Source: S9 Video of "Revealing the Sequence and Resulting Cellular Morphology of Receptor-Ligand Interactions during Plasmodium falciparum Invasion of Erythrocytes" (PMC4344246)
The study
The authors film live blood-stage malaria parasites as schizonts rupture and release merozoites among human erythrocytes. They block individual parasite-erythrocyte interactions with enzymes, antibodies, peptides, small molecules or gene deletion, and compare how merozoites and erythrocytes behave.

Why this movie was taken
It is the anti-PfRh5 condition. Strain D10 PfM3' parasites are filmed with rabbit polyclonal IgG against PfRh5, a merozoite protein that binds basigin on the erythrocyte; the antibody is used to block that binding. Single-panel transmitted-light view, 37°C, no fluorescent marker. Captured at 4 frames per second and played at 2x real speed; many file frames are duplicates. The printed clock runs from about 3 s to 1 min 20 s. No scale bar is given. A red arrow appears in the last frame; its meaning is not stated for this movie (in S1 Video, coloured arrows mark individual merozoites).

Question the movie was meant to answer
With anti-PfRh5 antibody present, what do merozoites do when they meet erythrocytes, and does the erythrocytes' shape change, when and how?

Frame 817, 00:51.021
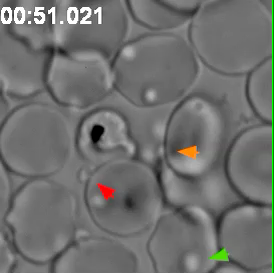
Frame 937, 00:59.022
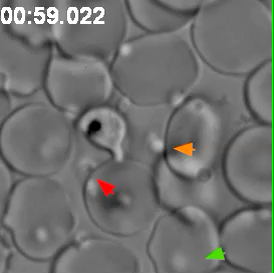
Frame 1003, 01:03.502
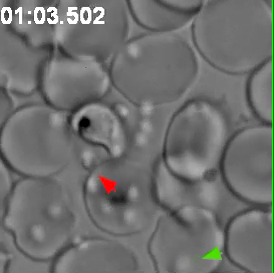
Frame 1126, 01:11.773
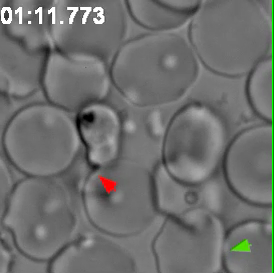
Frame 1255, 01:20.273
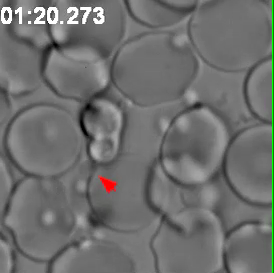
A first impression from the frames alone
Infected cell becomes two-lobed, with a round compartment in the pigment-free lobe. Seen: between about 1:08 and 1:13 the teardrop turns into two lobes. The pigment stays at the far pole, and the lobe at the old merozoite contact shows a rounded, bright-rimmed body with a darker centre that persists to the end. It looks larger than the free merozoites. Inference: it could be host cytoplasm segregated from the parasite, a second parasite, a budding vesicle, or, least likely on size, a merozoite that entered an already infected cell. Early pre-egress rearrangement is also possible.

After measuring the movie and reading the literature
Tilting infected cell shows a ring-like lower lobe
In the last 12 seconds one already infected red cell turns, apparently onto its edge, and looks two-lobed with a bright-rimmed grey patch in the lobe without pigment; this is best read as a changed view of a folded host cell, not as proof of a new compartment or a second parasite.

What fills the lobe cannot be settled here: this is one cell, in one focal plane, with no dye. What can be asked is whether the late two-lobed form needs a new compartment.

The cell already carries a parasite when the movie begins. It holds a black pigment clump, and host cell lies around and below the parasite. By mid-movie it is a teardrop with a narrow tail. The tail broadens from about frame 1003, a grey centre appears from about 1081, and the ring is plain by 1108-1111 on an evenly running clock. It lasts to the end. The first reading needs two corrections. The grey core is about as wide as a free merozoite; only the body measured to its rim is larger. And the rim, closed at onset, is lopsided by the last frames, with a notch that is clear on one side only.

In the same seconds the pigment moves to the far pole, shrinks from 205 to 64 pixels and blurs, while a background patch shifts 3 pixels or less. I infer that the cell rolls towards its edge. The ring forms inside the old tail, and its core starts at red-cell grey.

The strongest objection was that the core later falls to about 89, below flat red cells at 110-114. A control in the same movie answers it in part. One pigment-free red cell narrows as if tipping on edge; its interior falls from about 110 to 56 beside a bright rim, then recovers in part as it widens. Darkening therefore needs no internal body. The match is imperfect, because that core is a stripe and not a round patch.

Elsewhere, two rounded pigment-free cells in the RON2-peptide movie show a grey centre, bright rim and dark halo. One infected bystander in the heparin movie turns repeatedly and shows a bright-rimmed grey body with a flap. None of five movies shows the exact two-lobed ring.

I favour a rolling, folded infected cell whose host flap is seen as a thick lobe, at about 78%. A parasite structure brought into view remains possible. Merozoite entry is very unlikely: none is seen, and the paper scored 0 invasions in 12 such ruptures. A second parasite, budding and pre-egress change have little support.

The source paper uses this movie for deformation and absent echinocytosis; the text and figures I opened do not discuss this bystander. The nearest paper opened separates host and parasite regions in infected cells but reports no such event. Interest is low.

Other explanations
1. A real internal structure (vacuole, nucleus or fold of the parasite) brought into view by the turn: about 0.13. For: round, fairly sharp core; dark spots beside the pigment in early frames. Against: no continuous track from those spots (backward tracking lost the target); darkening alone is reproduced by a pigment-free cell.
2. Second parasite: about 0.04. For: rounded body. Against: no second pigment mass, though a very young parasite would have none.
3. Early pre-egress change: about 0.02. PMC3564835 describes vacuole swelling and red-cell cytoplasm shrinkage over about 7 min. Against: one pigment clump, no visible merozoites, onset within about 2 s of a turn.
4. Budding vesicle: about 0.02. Against: no closing neck by 1255; the recording stops there.
5. Merozoite that entered: about 0.01. For: core is merozoite-sized. Against: no entry seen; the paper scored 0 invasions in 12 D10 ruptures with this antibody.
Active folding by merozoite contact versus passive tumbling cannot be separated; both fit the best explanation.

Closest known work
Nearest opened: PMC2582953 (read in part). Lifetime imaging separates host cytoplasm, parasite and often a peripheral zone in cells with trophozoites or early schizonts. Same: host cytoplasm and parasite are distinct regions. Differs: no two-lobed change over time.
PMC8889714 (keyword passages): holotomography of P. knowlesi- and P. falciparum-infected cells; same: label-free infected-cell shape; differs: no turning or ring-in-lobe in the passages read.
PMC3564835 (keyword passages): pre-egress shape change; differs: mature schizonts, minutes.
PMC6148197 (not opened, abstract opening only): Babesia merozoites deforming red cells.
Left as new: only the single description of this two-lobed view. Seven searches returned no paper reporting it; that is not proof that none exists.

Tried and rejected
Whole-cell area and solidity: segmentation failed on the pigment side and leaked into neighbours. Neck from single-row gradient edges: jumped between inner and outer rims, replaced by reading row profiles. Ring onset by local minimum: locked onto cell edges in most frames before 1108, so onset is visual. Splice or clock jump: rejected. Backward tracking before 1081: lost the target. First control measurement, averaged over rows 150-170: missed the dark core and mixed in the cell edge, replaced by single-row profiles. Same two-lobed ring in S1, S2, S5, S7, S10: not found in sampled frames.

